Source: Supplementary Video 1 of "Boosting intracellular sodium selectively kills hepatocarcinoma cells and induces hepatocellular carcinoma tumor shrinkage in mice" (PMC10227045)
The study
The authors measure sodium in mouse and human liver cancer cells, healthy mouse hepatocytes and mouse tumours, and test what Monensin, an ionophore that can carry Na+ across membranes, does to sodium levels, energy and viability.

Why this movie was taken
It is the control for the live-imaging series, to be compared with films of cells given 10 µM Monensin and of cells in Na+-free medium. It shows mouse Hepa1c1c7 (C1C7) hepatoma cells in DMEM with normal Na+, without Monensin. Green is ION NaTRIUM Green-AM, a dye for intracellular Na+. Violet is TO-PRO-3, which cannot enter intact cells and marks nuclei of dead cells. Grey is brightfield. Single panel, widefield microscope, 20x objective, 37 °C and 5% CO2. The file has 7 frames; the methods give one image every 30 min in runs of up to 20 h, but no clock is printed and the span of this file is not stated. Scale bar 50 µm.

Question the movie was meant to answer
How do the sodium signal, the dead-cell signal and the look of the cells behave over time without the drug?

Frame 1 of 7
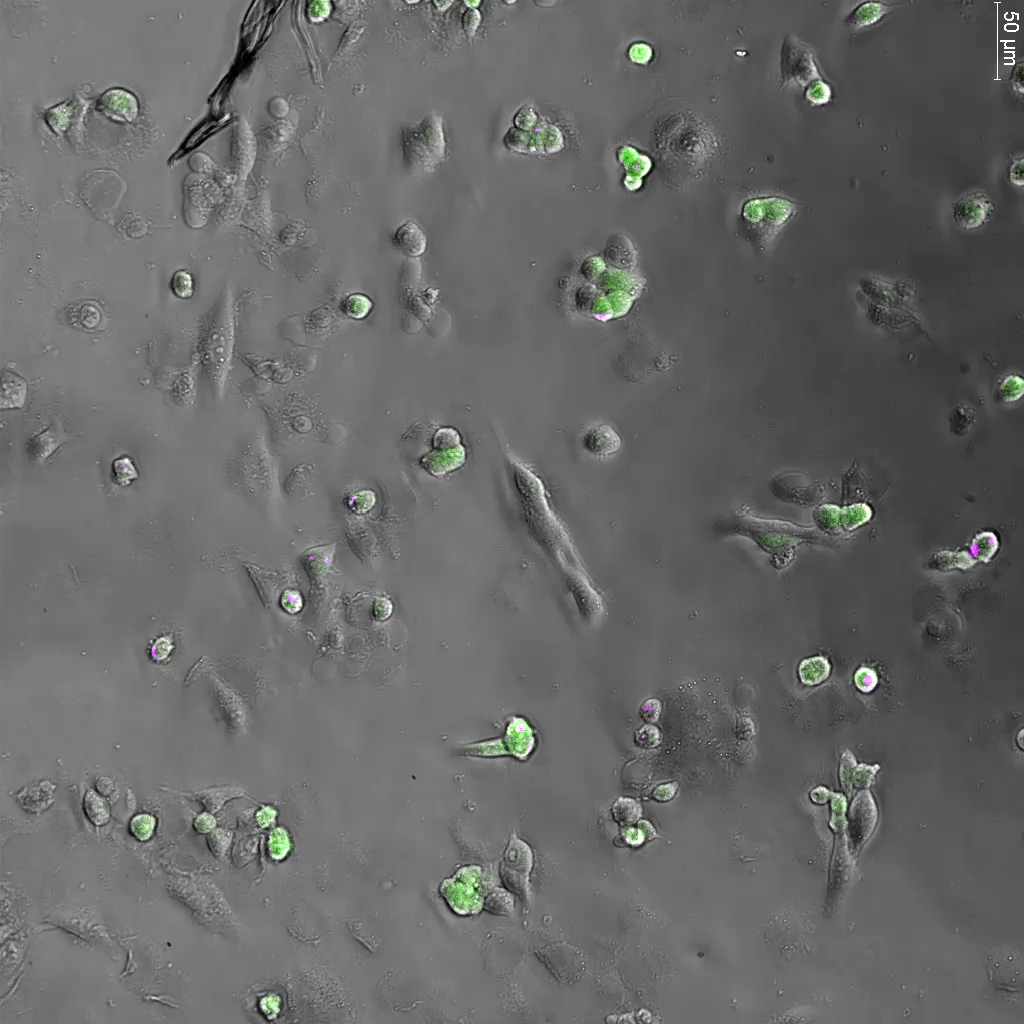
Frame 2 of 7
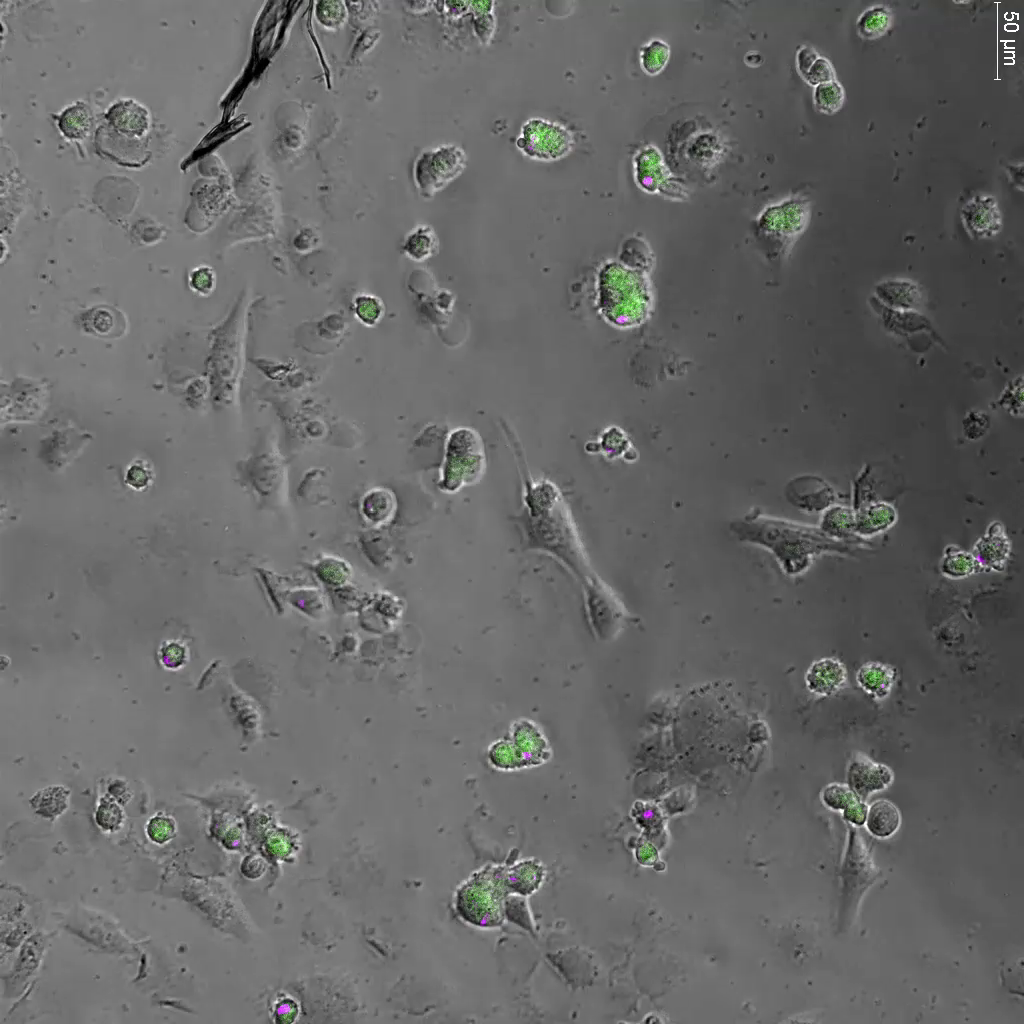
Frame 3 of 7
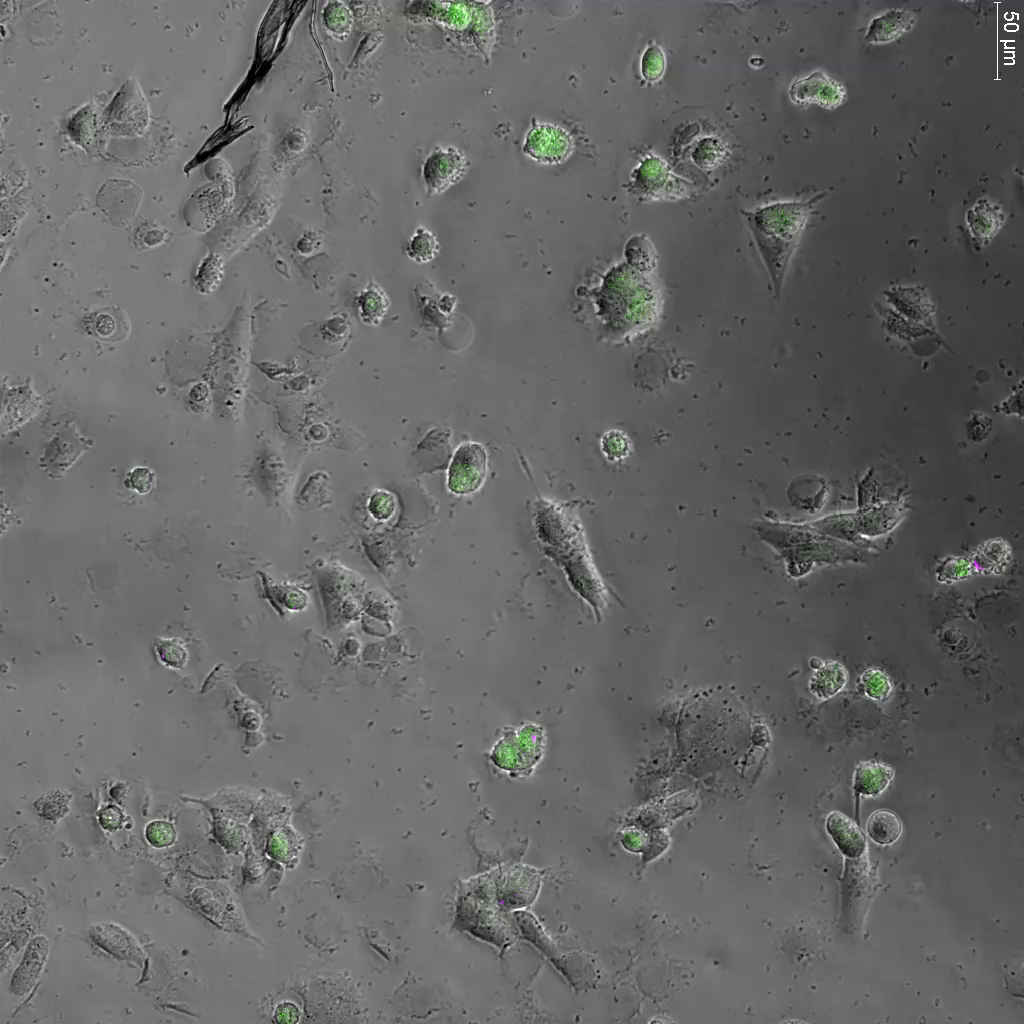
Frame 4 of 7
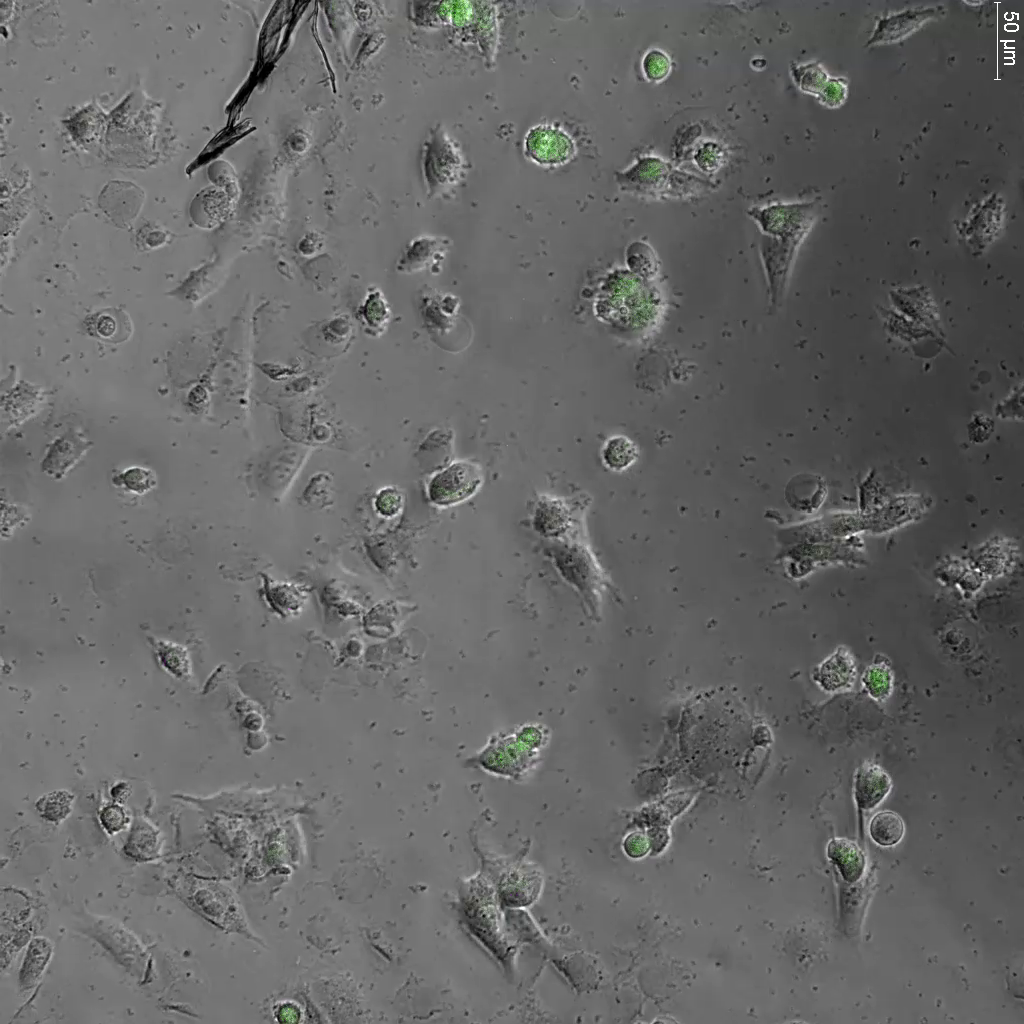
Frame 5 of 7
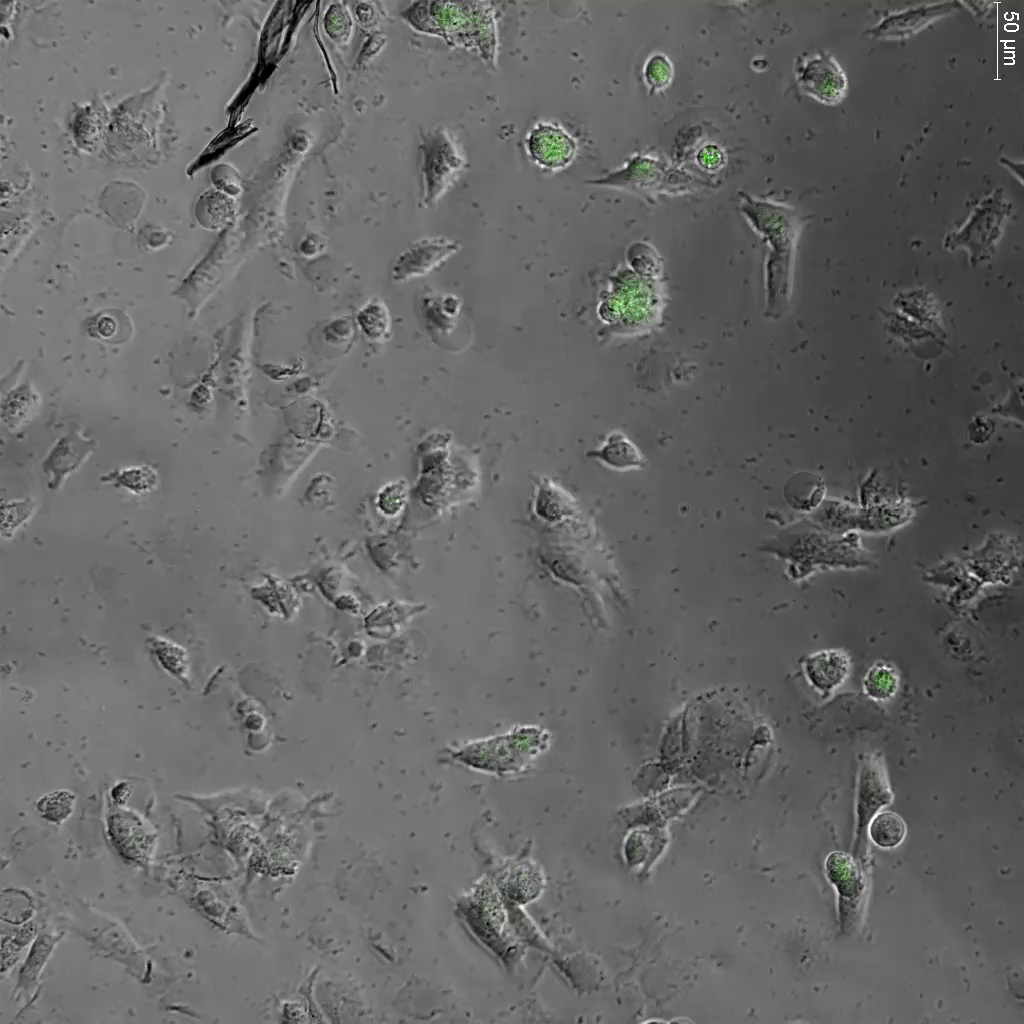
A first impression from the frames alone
Blebbing cell with a TO-PRO-3 spot recovers, brightens briefly in Na+ dye, dims while still round, then attaches. Seen: a fairly smooth, dim round cell puts out lobes and carries a TO-PRO-3 spot in frame 2. In frame 3 it is compact, without the spot and brighter in Na+ dye. In frame 4 it is dim but still round, and from frame 5 it has pointed processes. Known: blebbing can be reversible, and a membrane breach lets Na+ in and can be repaired. Inference: a transient membrane leak or Na+ load, then repair and pump-driven clearance, then adhesion, would give this order. The dimming before spreading is hard to explain by thinning alone. Attached debris plus focus change and dye loss is the simpler alternative.

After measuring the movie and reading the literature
Blebbing cell with brief death-dye spot reattaches
One rounded liver-cancer cell carries a small patch of death dye in one frame, looks greener in the sodium dye in the next, and then spreads; patches and green rises also occur separately in other cells of the film, so this cell is not evidence for a healed membrane leak.

The tests that would decide the cause cannot be run: there is no z-stack, raw data, membrane-repair marker or calibrated sodium signal. What follows separates what is seen from what is guessed.

The observation holds, in one cell. In the untreated control film an isolated hepatoma cell has two lobes and a TO-PRO-3 patch in frame 2, is compact, patch-free and greener in frame 3, dim but round in frame 4, and spread from frame 5. Its green runs 3164, 7650, 2660, 0 over frames 2-5. Weak colour is floored to grey in at least 94% of pixels, so the size of the rise is uncertain.

The leak-and-repair story is not supported. Dye entering through a hole should light the nucleus; here it is an edge crescent of 6.4 by 3.8 um. Green is low when the patch is present. Across the film, 11 of 35 green windows rise more than 1.5-fold between frames 2 and 3, and only 3 of those 11 are near a patch. By hand count about 3 of 10 windows near patches rise, and 8 of 25 elsewhere, so a patch does not predict a rise.

Patches also come and go on cells that live. Of 16 in frame 2, none remains by frame 5, and for 8 the cell or clump clearly spreads or flattens later; the other 8 could not be judged or did not. In Video 4, without extracellular sodium but with Monensin, 6 of 10 carriers clearly spread, 2 probably, 1 stayed round and 1 was unclear; 9 of 10 stayed nearly free of green.

Some results go against my reading. A second cell, 368,505, also loses a patch and then brightens from 1078 to 7134, although it was bright in frame 1 with the patch present. The focal cell dims while round, which thinning cannot explain. A sodium-free film cannot rule out a leak. In Video 2 patches persist, so the pattern is limited to the cells counted in Videos 1 and 4.

My reading, by inference, is a blebbing cell settling down with dye-stained material on or in it, seen through an uncalibrated and fading dye. Blebbing before attachment is known from stem cells; reversible blebbing and membrane repair are reviewed elsewhere. The paper's Figs 1 and 4 and Supplementary Fig. 1 do not show this event. What is left is a caution: in Videos 1 and 4, small early TO-PRO-3 patches should not by themselves be counted as dead cells.

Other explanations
1. Transient leak, Na+ entry, repair, pump clearance (about 8%). For: the order in the focal cell; a partly similar second cell (368,505). Against: edge crescent, not a stained nucleus; green low when the spot is present; green rises are about as common away from spots (8 of 25) as near them (3 of 10). A breach should also let dye escape. Tests needed (repair marker, ouabain, ratiometric Na+, z-stack) cannot be run here.
2. Anastasis (about 5%). For: blebbing can reverse. Against: no caspase or nuclear marker; dynamic blebbing of detached cells suffices.
3. Real transient Na+ change without a leak (about 12%). For: dimming while round; spot-free cells rise too, and 443,165 goes 2836, 7550, 1053. Against: single-wavelength, thresholded signal; that cell also changes shape.
4. Codec or display artefact (about 5%). For: hard colour floor. Against: similar spots last two or more frames in other cells.
Remainder: unresolved.

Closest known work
Nearest: PMC6414319 (passages opened): dissociated human embryonic stem cells show dynamic, non-apoptotic blebbing that hinders attachment and is stopped by laminin. Same: blebbing, then attachment. Different: cell type, no Na+ dye, no TO-PRO-3. Left as new: only one hepatoma cell with a focal TO-PRO-3 spot and a green rise in that sequence, of unknown cause.
PMC6170572 (passages opened): review of anastasis; blebbing can reverse, liver cells included; differs in a known death stimulus and markers.
PMC9622947 (passages opened): review of ESCRT-III repair and survival; the proposed mechanism, no Na+ imaging in the passages read.
PMC5045488 (passages opened): Na+ dyes in prostate cancer cells; a ratiometric dye removes thickness, bleaching and dye-concentration effects; CoroNa leaks. ION NaTRIUM Green is not the dye shown to leak.
PMC6551822 (passages opened): necroptotic bodies; no recovery sequence in the passage read.
PMC5712531 (search result only): non-professional phagocytes engulf dead cells; not C1C7.

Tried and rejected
Wrong cell: rejected, step equals field shift. Duplicate frames: rejected, mean difference 6-10 grey levels per step. Whole-field brightening in frame 3: rejected. Whole stained nucleus: disfavoured by size and crescent shape. First spot tracking swapped x and y and was discarded; redone in checks. A check failed on an import. Focus: bright-field look changes between frames 1-2 and 5-6, less across 2-4; small focus shifts remain possible. 'Spots mark surviving cells in all the films': rejected as too wide, since Video 2 (Monensin with Na+) counts are 32, 132, 150, 125, 91, 78, 75 and Video 3 has only 5, 4, 1, 0, carriers untracked. Fixed windows let neighbours enter (453,9; 300,603; 647,814), so their green rises are not relied on. Searches for transient TO-PRO-3 uptake in reattaching cells found nothing close.

